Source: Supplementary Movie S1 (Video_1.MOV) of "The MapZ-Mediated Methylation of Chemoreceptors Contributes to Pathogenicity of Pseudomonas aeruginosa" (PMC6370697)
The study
The authors ask how the c-di-GMP-binding adaptor MapZ and the methyltransferase CheR1, which act on chemoreceptors, affect chemotaxis and infection by the bacterium Pseudomonas aeruginosa.

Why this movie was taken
It is the PAO1 (reference strain) recording in a scratch-wound assay; other movies show a MapZ-overexpressing strain and a cheR1 deletion mutant. A confluent layer of human lung-derived A549 cells was scratched with a fine tip in buffer with tryptone. Single panel, phase contrast plus fluorescence: A549 cells in grey/white; bacteria green (Vybrant DyeCycle Green); propidium iodide marks damaged cells (probably the yellow overlay; colour not stated). 20x objective. The printed clock runs 00:00 to 30:02, probably min:s, about 20 s per frame over 91 frames; the methods instead say every 30 s for 15 min. Whether 00:00 is before or after scratching is not stated. Scale bar probably 10 µm, as in the matching figure.

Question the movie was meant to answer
How, if at all, do the position and number of bacteria near the wounded cells change over time?

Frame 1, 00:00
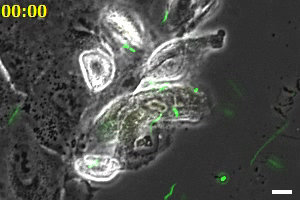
PAO1 swims here among human A549 epithelial cells at what looks like a fresh wound edge. Each bacterium normally drives itself with a single polar flagellum, while chemoreceptors feed CheA and CheY to bias its runs and reversals. CheR1 methylates those receptors so that they adapt and the cell can compare concentrations over time; in other work, MapZ bound to c-di-GMP inhibits CheR1. Torn host cells probably leak amino acids and other solutes, so the test is whether reference-strain bacteria gather there, against the amino acids already in the tryptone buffer.

The scratch has probably already been made: flat, spread cells on one side give way to bare substrate, and the cells at the margin are folded, granular and retracted, with rounded, refractile neighbours. A faint tint over the folded cells may be propidium iodide entering through leaky membranes, but it is weak.

Bacteria are still sparse, roughly a dozen or so, divided between the open gap and the damaged margin. Some draw long, curved streaks, as expected of swimming during the exposure, and others are compact on or beside host cells, perhaps attached or pausing. A few already lie at the damaged cells, but one frame cannot distinguish attraction from chance encounter.

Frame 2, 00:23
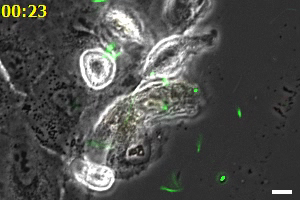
PAO1 is exchanging positions around the wound rather than accumulating there yet. Swimming cells normally cross tens of micrometres per second, so most of the bacteria have new positions after 23 s and cannot be traced individually. Roughly a dozen or so remain, in the gap and at the margin. Two are exceptions: a compact bacterium on the outer edge of the folded cells and one in the gap hold their places, probably attached. Two or three now sit against the rounded cell behind the margin, while those over the lower rounded cell have gone, so early contacts appear reversible. This is too little turnover to show attraction.

The injured A549 cells are still changing shape: the elongated tip draws back, and the lower rounded cell and the folded cell's dark inclusion shift while marks on the bare substrate stay put. That suggests recoil or settling after tearing, through released tension or cytoskeletal collapse. The faint probable propidium iodide tint has not clearly strengthened.

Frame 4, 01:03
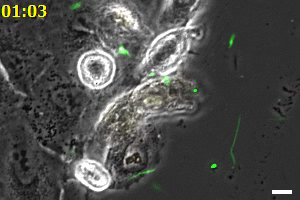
PAO1 is now splitting into bacteria that linger at the damaged cells and bacteria that pass through, with no net gain: about ten remain. Two hold position in the cleft between the elongated and folded A549 cells, and the one on the folded cell's outer edge stays put. The small group beside the rounded cell shifts about 5 µm, then stops. Lingering could mean adhesion or trapping in a crevice as readily as attraction, since others over the folded cell leave within 20 s. In the gap, one swimmer's track bends sharply, probably a turn, the behaviour that chemoreceptor signalling biases.

The compact gap bacterium was not attached, as I had suggested: it moves about 8 µm in 40 s, far slower than swimming, perhaps by drift or surface crawling.

The elongated cell's tip draws in quickly, then more slowly, curling into a small loop, while the rounded cells become smoother, consistent with recoil and loss of adhesion. An oval in the folded cell, possibly its nucleus, looks slightly more tinted, but this is weak evidence of propidium iodide entry.

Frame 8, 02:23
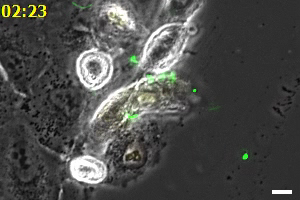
PAO1 begins to cluster at the damaged A549 cells: the cleft between the elongated and folded cells goes from two bacteria or clumps to at least three, mostly in the last 40 s. Another bacterium appears over the folded cell's crease at 02:03 and is still there, turned, at 02:23. The total is still about ten and fewer swimmers cross the gap, so this is redistribution. It fits attraction to leaked solutes, but trapping or adhesion in crevices would do the same, and numbers are small. Near the rounded cell, bacteria shift or exchange toward the elongated cell, so they remain mobile.

The compact gap bacterium wanders about 4–7 µm per 20 s, changing direction, which suggests a non-swimming cell diffusing rather than steady drift.

The folded cell keeps retracting, exposing a small pale bulge, possibly a bleb. The bacterium at its outer edge does not follow, so it is probably stuck to substrate or membrane remnants, not to the cell body as I implied. Probable propidium iodide signal strengthens slightly in the folded and granular areas, as expected if dye is leaking in slowly.

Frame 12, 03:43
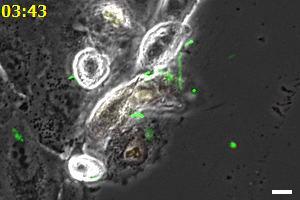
PAO1 now keeps two sites on the folded A549 cell while other contacts come and go. About three bacteria or clumps stay in the cleft throughout, shifting slightly with the retracting host cells, which fits adhesion or wedging between them. The bacterium at the crease turns during the first 40 s, then holds an arc through 03:43. It may be pinned and pivoting, or two cells end to end.

Bacteria beside the rounded cell leave within about 40 s, and a different one touches its far side at the end. A straight streak, nearly 20 µm long, shows fast swimming along the wound margin. The total fluctuates around 10–13, so retention is clearer than recruitment.

In the granular area below the crease, the dark inclusion, possibly a nucleus, gains a faint rosy tint around it, and the folded cell also gains a little signal. This may be propidium iodide entering and binding nucleic acid as membranes fail; neighbouring intact cells stay unstained, which supports a leak in these cells, but the dye assignment is tentative.

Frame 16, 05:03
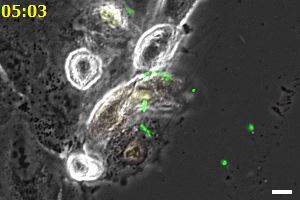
PAO1 is being held at the folded A549 cell without growing in number there. About three bacteria or clumps stay in the cleft, while the total drops from about a dozen to seven, then nine. The bacterium by the rounded cell and those along the elongated cell's outer edge leave within 20 s. Retention is therefore site-specific, but recruitment is still not evident.

The crease bacterium loses its arc: it tilts, bends and reverses its curve, then ends upright about 5 µm deeper over the cell. It is probably motile but confined or loosely tethered, or it has been replaced. Another appears over the granular area at 04:42 and turns by 05:03, so damaged cytoplasm may now be holding a second visitor. The compact gap bacterium wanders about 12 µm, giving no sign of attraction.

The rounded and elongated cells keep pulling inward. A small dark body now sits at the elongated cell's withdrawn tip, probably a membrane remnant or bleb left by retraction, and a dark sphere about 3 µm wide sits at the granular area's margin, possibly another bleb. The lower rounded cell gains a side lobe. Probable propidium iodide signal rises by roughly a tenth or more, so damaged cells keep taking up dye.

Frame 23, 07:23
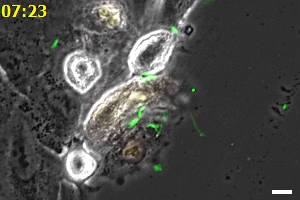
PAO1 now gains ground on the damaged A549 cells, the first hint of recruitment rather than retention alone. Until 06:03 the folded cell and granular area hold about five bacteria or clumps. From 06:23 there are seven or eight, with newcomers at the crease, in the folds beside it and at the granular area's lower margin. The structure at the crease roughly doubles in length within 40 s, far too fast for growth, so a second bacterium probably joined end to end. The bacterium in the granular area keeps turning without leaving, as if motile but tethered or confined.

The cleft does not gain and seems to lose its outermost member. Attraction to leaked solutes fits, but random encounter followed by trapping could give the same rise. Another bacterium stays two minutes on marks in the bare gap, so attachment does not require a host cell. Both compact gap bacteria vanish by 05:42; diffusion out of the focal plane would do this as readily as swimming.

The lower rounded cell loses its side lobe, consistent with bleb retraction, while a second dark sphere appears beside the upper granular area, probably a fresh bleb. Probable propidium iodide signal in the folded and granular areas climbs by about a fifth to a quarter, so their membranes remain leaky.

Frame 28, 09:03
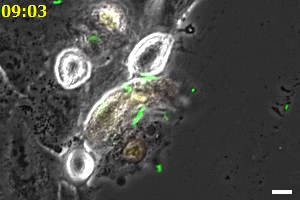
PAO1 does not build on the recruitment hint, but it does not lose it either. The damaged A549 cells and their edges hold about seven or eight bacteria or clumps throughout, although overlapping bacteria blur the count. The granular-area bacterium straightens, spreads into a curved streak at least 15 µm long at 08:03, then is gone. That suggests a motile cell escaping loose confinement, so retention there was reversible.

One bacterium appears between the rounded and folded cells at 08:23. By 08:43 a bacterium, possibly the same one, sits on the folded cell's inner edge and stays there, so arrivals offset departures. The crease pair becomes a narrower, straight line about 11 µm long, either aligning end to end or losing a member. Swimmers disappear from the gap after 08:23 while more bacteria appear over the cells behind the margin, an exchange rather than a one-way gathering.

The rounded cell shifts about 5 µm away from the wound and loses its pointed tail, probably as a remaining adhesion releases. Probable propidium iodide signal creeps up in the folded cell and rises by about half in a granular cell farther behind the margin, so membrane leakage is not confined to the torn edge.

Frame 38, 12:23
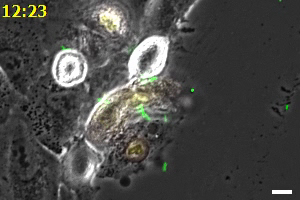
PAO1 is being retained in a few niches on the damaged A549 cells, without a clear further gain. Roughly six or seven bacteria or clumps occupy the folded cell and cleft at the end, and eight or nine if the outer edge and granular margin are included. A brief influx at 10:43 raises the total to about 14, mostly behind the margin, but several have left by 11:23.

The crease line swings upright, then opens into a fork at 10:03, supporting at least two bacteria hinged or overlapping at a common anchor. Beside the granular area, another keeps reorienting within a few micrometres, probably loosely tethered. The earlier inner-edge bacterium had left by 09:43, so its stay was short; a later visitor approaches that edge at 10:43 and contact persists through 12:23.

The lower rounded A549 cell steadily loses its bright phase halo and broadens through the interval. It may be flattening again, or swelling and losing cytoplasm; its lack of propidium iodide signal does not support membrane rupture. In the already damaged cells the probable propidium iodide signal keeps rising, by about an eighth to a quarter, and the dark sphere at the granular margin swells to about 5 µm, as expected for a bleb on a dying cell.

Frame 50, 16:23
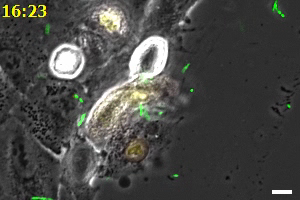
PAO1 is turning over its niches on the damaged A549 cells, not accumulating in them. The cleft group dims abruptly between 13:43 and 14:23, leaving perhaps one blurred bacterium, so retention there was not permanent unless the others moved out of focus. The bacterium held beside the granular area since 06:23 also breaks away after 14:03 and wanders about 10 µm by 16:23. The crease fork keeps flexing about its anchor, and the inner-edge visitor leaves by 13:43, though another contact forms further along that edge by 16:23.

The total rises to roughly 16–18, partly because a chain of three or four enters the open gap at 13:03 and folds into a branched clump. This aggregate stays far from the damaged cells, so the rise is not wound-directed recruitment. Paired bodies move behind the margin; one pair, near the rounded cell from 13:43, carries a small propidium iodide-like signal that other bacteria lack, so one member may be leaky.

The upper rounded A549 cell shifts about 3–4 µm and loses its dark centre, probably rounding further as adhesion weakens. The lower one grows still flatter or less dense. Probable propidium iodide signal rises slowly in all the damaged cells, most in the granular cell behind the margin.

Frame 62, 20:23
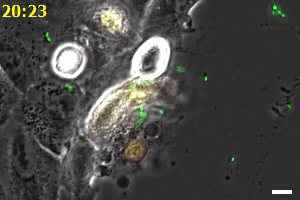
PAO1 releases its longest-held contact at the folded A549 cell. The bacterium fixed at that cell's outer edge since 00:00 detaches between 16:23 and 16:43, then wanders as far as about 16 µm. The one freed from the granular margin continues nearly 30 µm into the gap. Their short, directionless steps match passive diffusion, so both are probably non-swimming cells whose tether failed, not bacteria responding to the wound.

New contacts roughly balance these losses. A bacterium is over the folded cell's dense interior by 17:03, shifts and turns there for about two minutes, then is gone by 19:43. A second appears alongside it at 18:23 and persists through 20:23. The crease fork and its neighbour stay, probably tethered, a blurred signal persists in the cleft, and the gap aggregate stays anchored.

Behind the margin, the mobile pair keeps its propidium iodide-like signal as it pivots. Other bacteria, moving or still, rarely show it, so one member probably has a leaky membrane.

Dark bodies at the border of the flattened cell and granular area coarsen around 17:43–19:03, perhaps merging blebs. Probable propidium iodide signal rises further, most in the presumed nucleus and the granular cell behind the margin.

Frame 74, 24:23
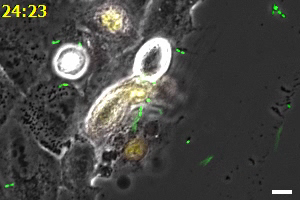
PAO1 extends its contacts to the intact-looking rounded A549 cell while the folded, damaged cell holds no more bacteria than before. A bacterium reaches the rounded cell's upper edge by 22:22 and one remains there through 24:23. A pair often sits along its lower edge, and another hovers above. This cell lacks clear propidium iodide signal, so retention is not confined to leaky cells.

On the folded cell, the interior visitor is gone by 22:22, while a contact beside the crease persists or is replaced. The crease fork narrows, then partly reopens, fitting a flexible tether. Outside the elongated cell, a doublet, if the same one, reorients and shifts about 9 µm without leaving.

Long streaks return to the gap from 23:43, so some bacteria still swim fast. The bacterium freed from the folded cell's outer edge instead ends roughly 30 µm farther along the margin, by an irregular path that fits diffusion.

The lower pair's propidium iodide-like signal lies beside its body at 23:43 and over it at 24:23. Such an offset is expected when a moving cell is imaged in successive channels, so a leaky bacterium remains the likelier reading. In the damaged host cells, probable propidium iodide signal rises another tenth or more.

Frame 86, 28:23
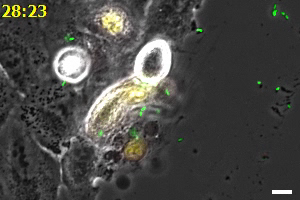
PAO1 loosens some of its longest-held contacts while taking up others, so the folded A549 cell still holds about six or seven bacteria. The crease chain separates by 27:23: two bacteria stay at the anchor and a blurred remainder shifts about 3 µm toward the granular area. This supports several linked cells rather than one flexible body. Two or three bacteria crowd the cell's outer part from 25:22 to 26:03; by 26:23 one is left on its bulge and persists through 28:23 while turning, probably adhering or tethered.

The doublet outside the elongated cell leaves after all, moving more than 10 µm along the margin to another host cell's edge. The rounded cell keeps a lower visitor, sometimes with the propidium iodide-like signal, but the upper one moves off. The bacterium once fixed to the folded cell's outer edge, if still the same one, wanders just outside the granular area.

In the gap, the aggregate sheds or stretches out a pair and two compact bacteria linger near the marks, so the total near 18 is not concentrated at the wound. A swimmer's fluorescence and phase images are displaced by sequential exposure. Probable propidium iodide signal still climbs in the folded cell and in the granular cell behind the margin.

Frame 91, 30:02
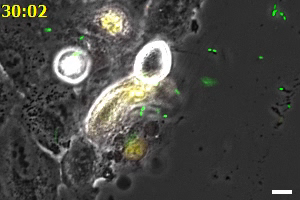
PAO1 ends the recording still trading places around the wound, with about six bacteria or clumps at the folded A549 cell, within its long-standing range. One bacterium just outside that cell, probably the one released from its outer edge at 16:43, moves about 14 µm over 100 s and touches it again. Undirected diffusion at the rate of its earlier wandering would carry it about 11 µm in that time, so chemotaxis is not needed. Meanwhile the bulge bacterium slides about 5–6 µm to the outer rim, so it was less firmly held than I suggested, while the crease pair stays anchored.

The intact-looking rounded cell loses its lower visitor by 29:22, perhaps across its surface, because a bacterium or pair then lies over its upper part. The doublet leaves its host-cell edge for the gap, and the gap aggregate remains.

Overall, the total rose from roughly a dozen to nearly twenty, but no lasting accumulation at damaged cells followed. Reversible retention is the clearer behaviour; attraction needs comparison with the other strains. Probable propidium iodide signal in the damaged host cells is at its highest, several times its starting level, while intact neighbours stay unstained.

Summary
PAO1 swims with a polar flagellum, and its chemoreceptors normally bias turning toward attractants. Wounded A549 cells probably leak such solutes. At 00:00 about a dozen bacteria, some streaking as they swim, are split between the bare gap and the torn margin. Bacteria cluster in the cleft between the elongated and folded cells by 02:23, a group that largely disperses around 14:00. The folded and granular areas with their edges hold about six bacteria or clumps at first, seven to nine from 06:23 to about 14:00, then about five to seven. Individuals are tethered, wedged or leave, while a crease group stays anchored to 30:02. The total reaches nearly twenty, much of the gain away from the damaged cells.

Meanwhile the elongated A549 cell draws in its tip and rounds up by 09:03, and the lower rounded cell flattens or thins from about 09:00 to 20:23. Probable propidium iodide signal rises gradually throughout, several-fold, in the folded cell, the presumed nucleus in the granular area and a granular cell behind the margin, but not in intact neighbours. This fits progressive dye entry and nucleic-acid binding. The MapZ-overexpressing recording shows a similar rise, so injury rather than this strain probably explains it.

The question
Bacteria repeatedly visit the wounded cells and some stay for minutes, but the modest rise in number there between about 06:00 and 14:00 does not last. Later gains lie largely in the gap, including an aggregate far from damage, and behind the margin. Stationary bacteria lose about half their fluorescence, so late counts may be slightly low.

The movie answers the descriptive question partly: positions turn over and retention is visible, but counts are small and blurred by overlap and focus. It does not establish chemotaxis. In wounded cystic fibrosis airway cells, PAO1 swarming began within about 20 s, peaked at 2–5 min and was much reduced by tryptone (PMC4816407). Any recruitment before 00:00 is therefore unseen, the tryptone here may mask gradients, and strain comparisons need replicate recordings.

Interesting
1. Bacteria at the folded cell's crease pivot, fork and separate while a group remains anchored from 09:03 to 30:02. A pilus, adhesin or membrane fold could tether them; a non-piliated strain bound wounded airway cells poorly (PMC4816407). I am fairly sure of the anchoring, but not of the mechanism or that the same individuals stay. Pilus and flagellar mutants, with faster imaging, would test this.

2. Dark, smooth spheres border the granular area. One at its lower margin grows steadily from about 3 µm at 05:03 to 6 µm at 30:02, while the nearby inclusion, probably a nucleus, gains signal. They could be swollen blebs of a dying cell. Confidence is moderate; a membrane dye, an annexin V marker and a bacteria-free scratch would test the identity and cause.

3. A bacterium fixed at the folded cell's outer edge for over 16 min detaches by 16:43, wanders at about 0.3 µm²/s, as a passively diffusing cell would, and probably touches the same cell again at 30:02. Retention and return can therefore occur without swimming. Release is clear; identity late in the track is less certain. Non-flagellated cells would show how much visiting diffusion alone produces.

